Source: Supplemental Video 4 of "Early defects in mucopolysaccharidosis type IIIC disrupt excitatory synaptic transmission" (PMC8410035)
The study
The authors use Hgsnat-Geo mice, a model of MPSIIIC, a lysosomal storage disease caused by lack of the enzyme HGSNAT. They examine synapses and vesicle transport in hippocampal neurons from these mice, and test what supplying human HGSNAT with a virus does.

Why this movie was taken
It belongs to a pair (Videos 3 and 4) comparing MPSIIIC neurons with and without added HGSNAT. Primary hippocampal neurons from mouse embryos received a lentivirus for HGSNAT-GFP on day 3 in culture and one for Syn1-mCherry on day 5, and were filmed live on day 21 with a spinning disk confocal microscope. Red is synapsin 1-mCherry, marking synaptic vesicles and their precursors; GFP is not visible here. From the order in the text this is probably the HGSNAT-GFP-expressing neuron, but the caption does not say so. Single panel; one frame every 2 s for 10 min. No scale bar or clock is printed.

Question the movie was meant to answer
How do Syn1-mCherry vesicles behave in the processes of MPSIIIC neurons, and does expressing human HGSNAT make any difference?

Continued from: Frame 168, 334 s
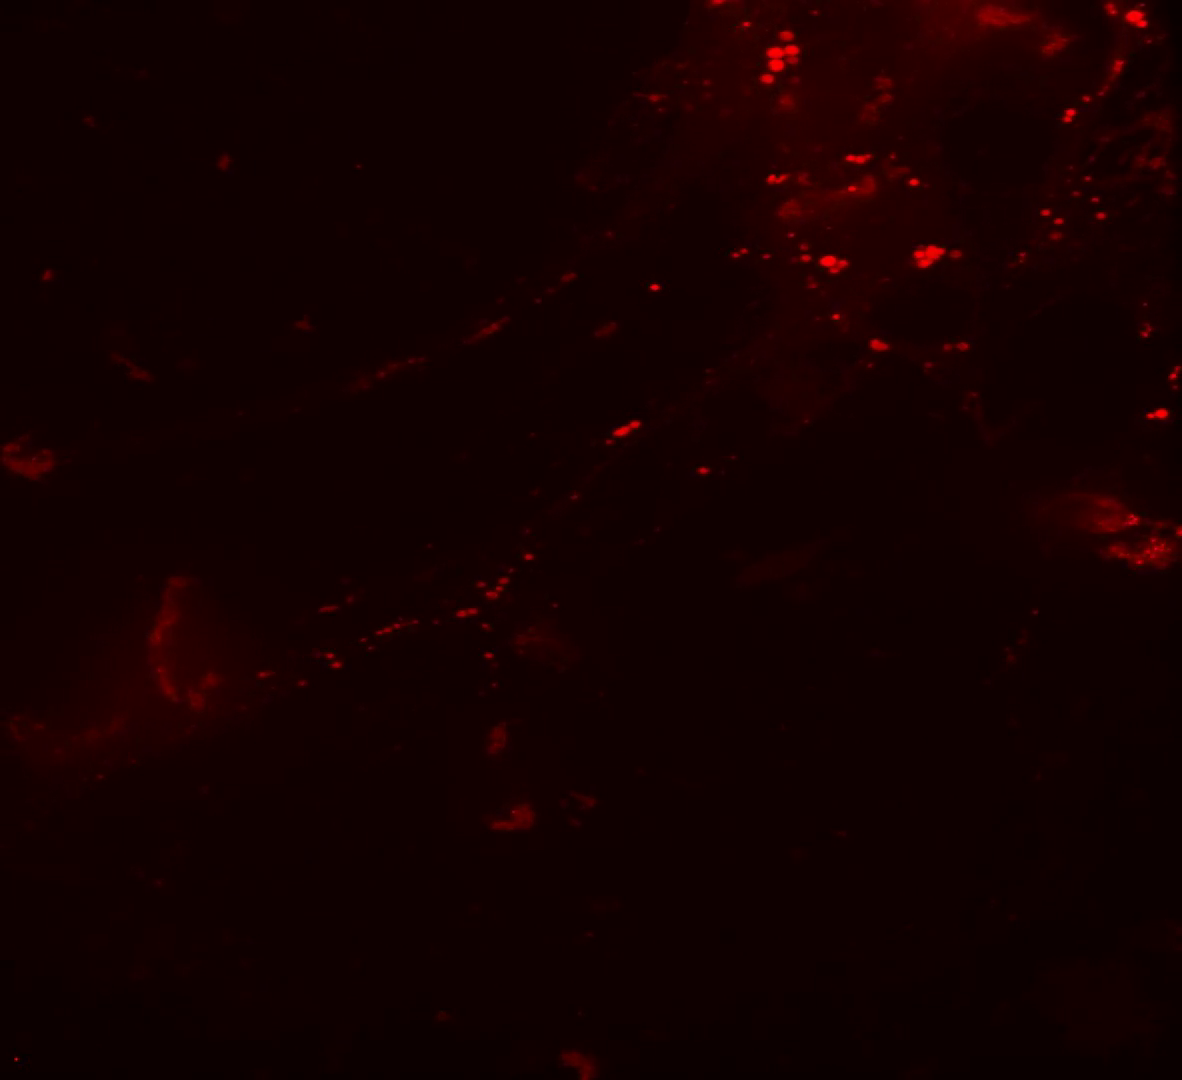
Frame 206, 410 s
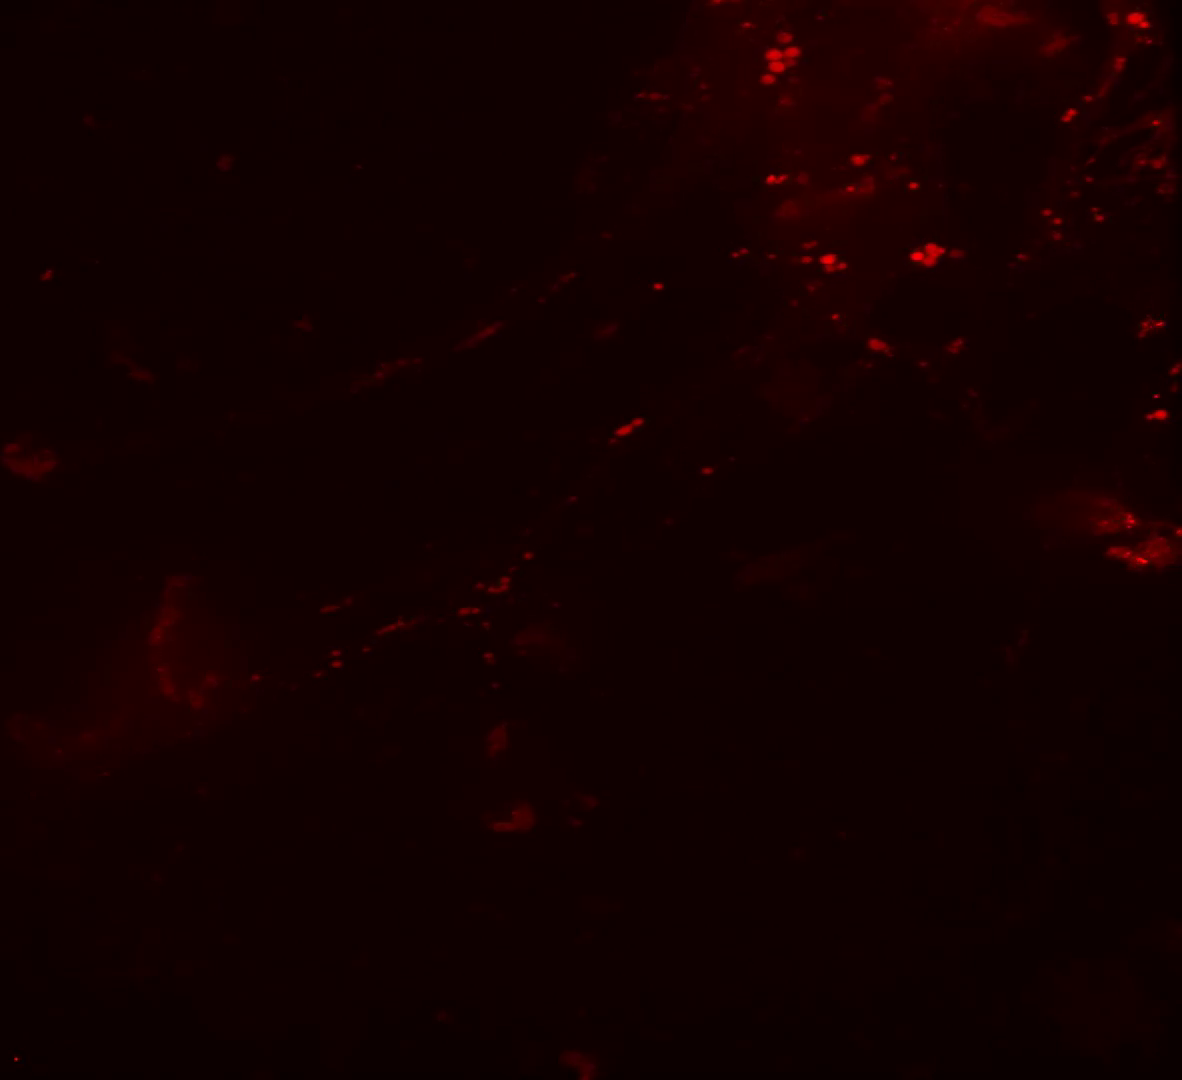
The carrier on the fine process past the isolated bright body completes its journey: it closes on a row of stationary puncta by about 356 s and joins it by about 370 s, after which it can no longer be told apart. If those puncta are boutons, this looks like delivery of synapsin-bearing cargo to a presynaptic site, though it may only have paused there, and one label cannot show capture.

Elsewhere the neuron mostly shuffles locally. Beyond the branch point, the punctum that ran earlier creeps further toward the branch point and draws close to a stationary pair, while the punctum nearest the distal hazy body drifts very slightly the other way. Opposite small displacements in one process fit carriers under competing or intermittent motor pulls, though tethering with local jostling could look similar.

In the soma, the row opened by about 220 s draws back into a rounded body, and the pair at the far corner of the lower strip turns and tightens from about 372 s. The large cluster keeps its lobes. Beside the soma, one punctum draws up against a stationary one by 346-352 s, steps away by 358 s and is back against it from 364 s. Such reversals suggest mobile but confined compartments; continued dimming may hide faint carriers.

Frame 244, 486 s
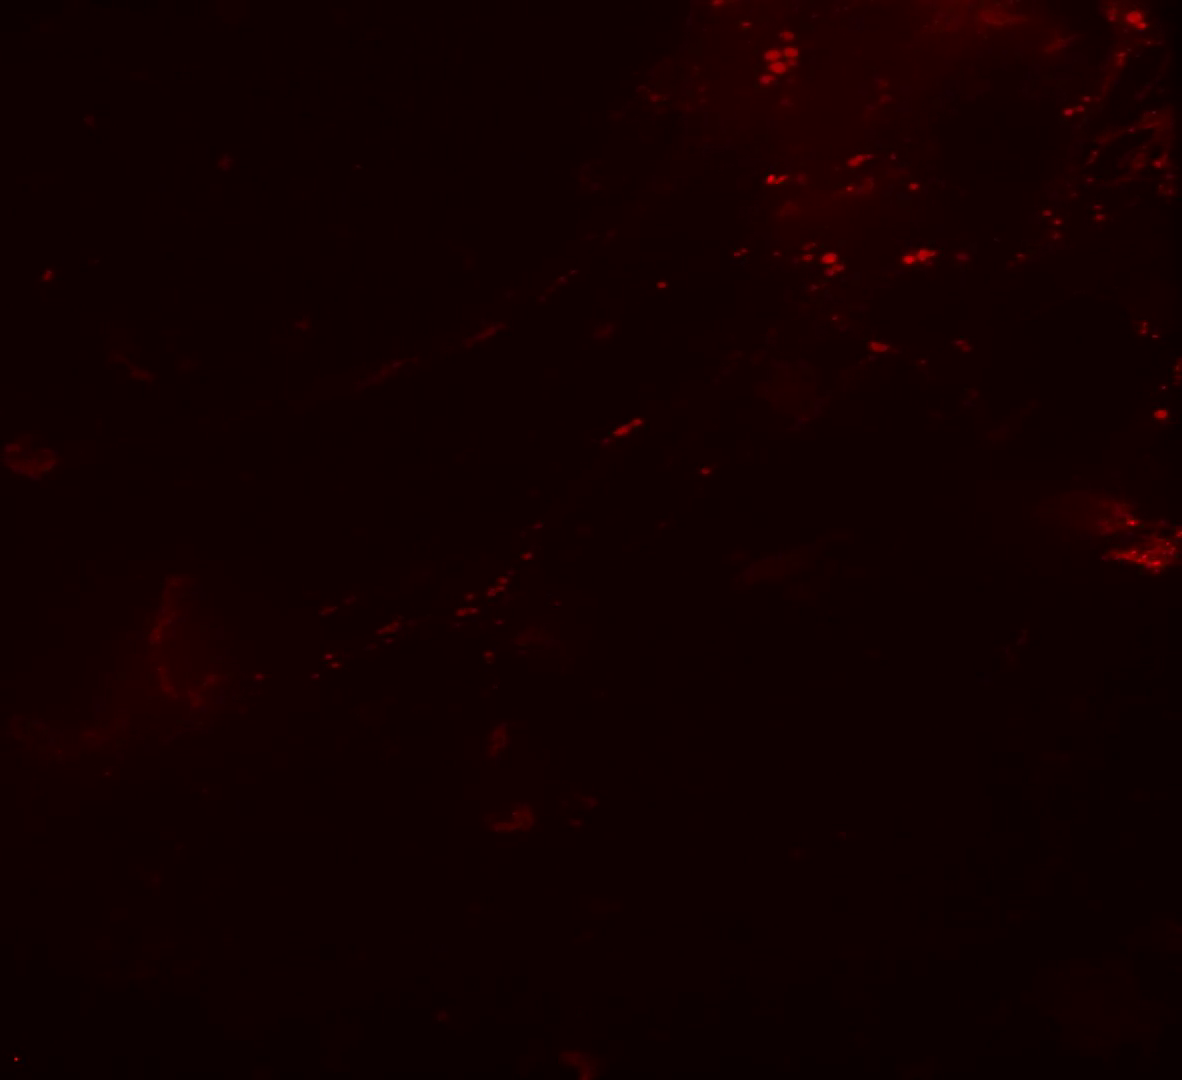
The soma again rearranges its large synapsin-bearing bodies without exporting them. By about 436 s, the cluster above the lower gap loosens from a compact bunch into a row of lobes, and it is still a row at 486 s. The bunch higher in the soma keeps its rounded lobes distinct. Such long-lasting separation continues to favour grouped organelles over fusing condensates, although dimming sharpens the lobes. Along the strip below the gap, one body briefly stretches and then shortens, while the pair at the far corner turns and fades.

In the lower process, puncta at the branch point line up more closely with the process axis, as expected if they are held along microtubules. One carrier between the elongated body and the branch point leaves its place at about 424 s and moves outward from the soma in steps, reaching the neighbourhood of the branch-point puncta by 486 s. It can be followed throughout, so this is slow directed movement rather than one punctum fading as another appears. In the same main process, the carrier that had moved the opposite way beyond the branch point now rests beside its stationary pair. The elongated body barely moves, so mobile cargo remains a minority.

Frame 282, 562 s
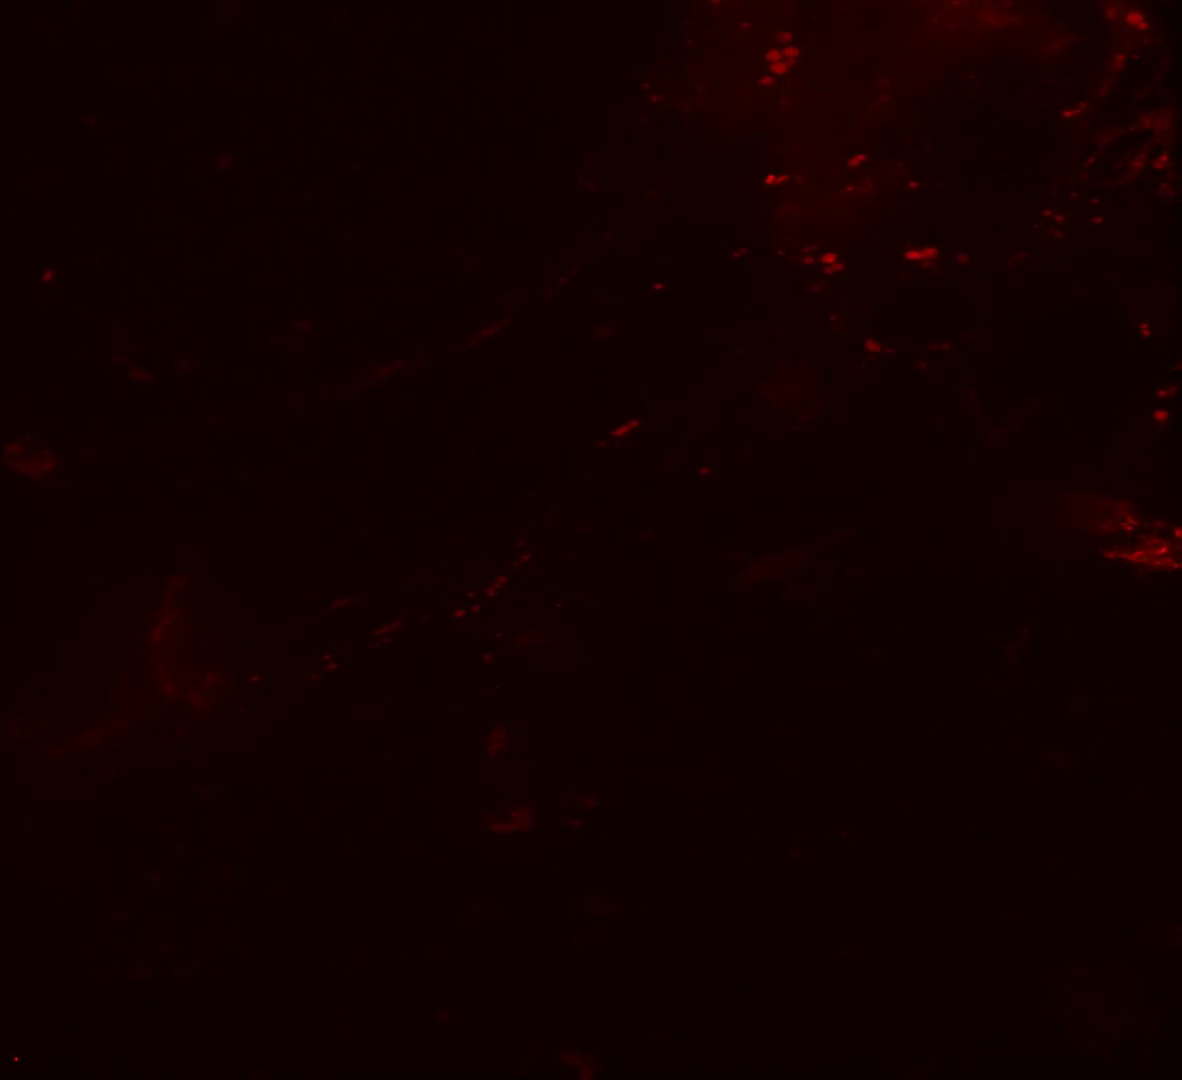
The neuron continues local, intermittent remodelling, with one directed shift. Along the strip below the gap, the far-corner synapsin-bearing body turns and thins in place, then from about 546 s stretches and moves toward its neighbour. By 562 s it lies as a short row along the strip. A pause followed by abrupt movement along the strip fits intermittent motor pulling, although cytoskeletal tugging could do the same. The cluster above the gap tightens, tilts, then flattens into a row by 562 s without leaving, while the higher bunch keeps its separate lobes.

In the lower process, the small punctum that has long sat at the outer end of the elongated body moves farther from it by about 540 s, and a rod at the branch point resolves into two puncta, supporting crowded carriers over single compartments. The carrier that had been moving outward comes to rest just short of the branch-point puncta by about 500 s and stays distinct for at least the next several seconds.

So far, mobile cargo is a visible minority that moves by separate runs and pauses in either direction, with no common flow. Whether HGSNAT changes that requires comparison with the paired neuron and measurements across many neurons.

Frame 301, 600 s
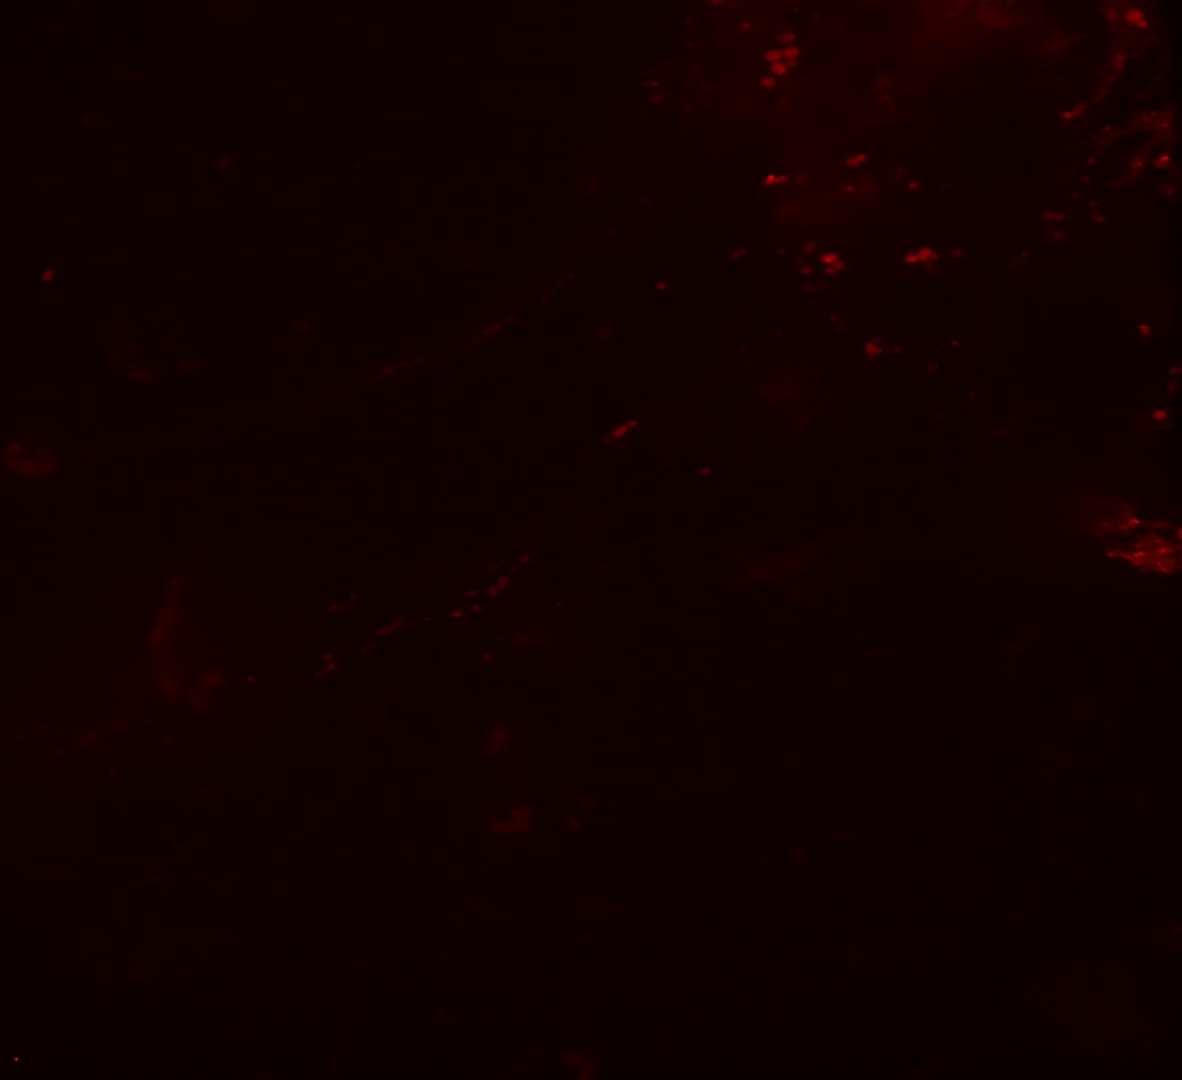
The neuron ends the recording with one more directed movement among otherwise local shuffling. Along the strip below the gap, the stretched far-corner body separates into two at about 570 s: one part stays near the corner, and the other keeps travelling along the strip and by 594-600 s lies close to the neighbouring body. The row was therefore at least two compartments, one of which was carried away while its partner stayed. Steady travel over most of the strip's length fits motor transport better than elastic recoil.

The soma's cluster above the gap leaves its row arrangement by about 574 s and tilts into an uneven bunch without travelling. The higher bunch keeps its lobes distinct to the end, still weakly favouring grouped organelles over fusing condensates. In the lower process, the punctum at the outer end of the elongated body is drawn back against it, while most branch-point puncta hold position.

Stationary or confined cargo is therefore this neuron's most common state, but a minority of carriers does make sustained runs. This neuron alone cannot credit those runs to HGSNAT or to its absence.

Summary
Synapsin 1 binds synaptic vesicles. From other work, motors carry vesicle precursors along axons, and boutons retain vesicles. Here Syn1-mCherry marks a diffuse pool, small puncta and much larger bodies in the soma and its processes (0 s). Most puncta hold position throughout, as stable boutons or stalled cargo would.

A minority make sustained runs in both directions. A punctum moves to the isolated bright body beside the soma (0-50 s). Another travels toward the soma in the upper process and apparently runs back (30-84 s), and one moves toward the soma in the thinner lower process (50-100 s). The clearest carrier leaves the isolated body at about 222 s, runs along a fine process, pauses at 276-320 s, resumes, and joins a row of stationary puncta by about 370 s. Others move toward the branch point from beyond it (until about 304 s), outward to it from the soma side (424-500 s), and along the strip below the gap (546-600 s).

In the soma, the cluster above the lower gap is stretched at 112 s, compact by 158 s, lobed at 258 s, a row at 486 s and an uneven bunch by 600 s, with little net travel. Intermittent, opposing motor pulls would explain this, as would tethering with cytoskeletal jostling. The signal fades strongly, probably mainly by bleaching, so small fast carriers may go unseen.

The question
The movie answers the first part. In this neuron most synapsin-bearing cargo is stationary or confined, and a small fraction moves by runs, pauses and occasional reversals, without a common direction. The run at 222-370 s shows transport best; the branch-point groups at 112, 258 and 486 s show confinement.

On HGSNAT it is only suggestive. In the first two minutes about 9-15 of 1,100-2,000 followed puncta end more than roughly four punctum widths from where they started, against 1-4 of 590-1,340 in Video 3, and fewer stay still here (73-79% against 83-87%). That direction would fit better transport with HGSNAT if this is the treated neuron. But treatment is inferred, each condition is one neuron, Video 3 is dimmer and frames different structures, and no scale bar is printed. Kymographs of identified axons from many neurons are needed.

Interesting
1. Somatic bodies keep separate lobes despite repeated contact (112-600 s). They may be grouped lysosomes or autophagic organelles holding synapsin-mCherry, since mCherry persists in lysosomes (PMC3931630), rather than liquid-like synapsin condensates (PMC7801664). Confidence is low to moderate. Test with LAMP1 and LC3 markers, photobleaching recovery and correlative electron microscopy.

2. Fading is uneven. The soma's haze keeps about one-sixteenth of its signal by 600 s, while a mesh at the field's edge, mostly below saturation at the start, keeps about two-fifths. Saturation alone cannot explain this. Dense, slowly exchanging synapsin, autofluorescent storage material or focus drift could; confidence is low. Test with an untransduced control, z-stacks and photobleaching recovery.

3. A moving carrier joins stationary puncta (about 370 s), and a resting one starts abruptly (about 222 s). Stationary sites may thus capture and release cargo, which storage could disturb. I am fairly sure of the movements, but not of capture. From other work, lysosomes and synaptic vesicle precursors move separately in axons (PMC7478246), so carrier identity matters. Test with synaptophysin and LAMP1 in a second channel, an axon marker and faster imaging.

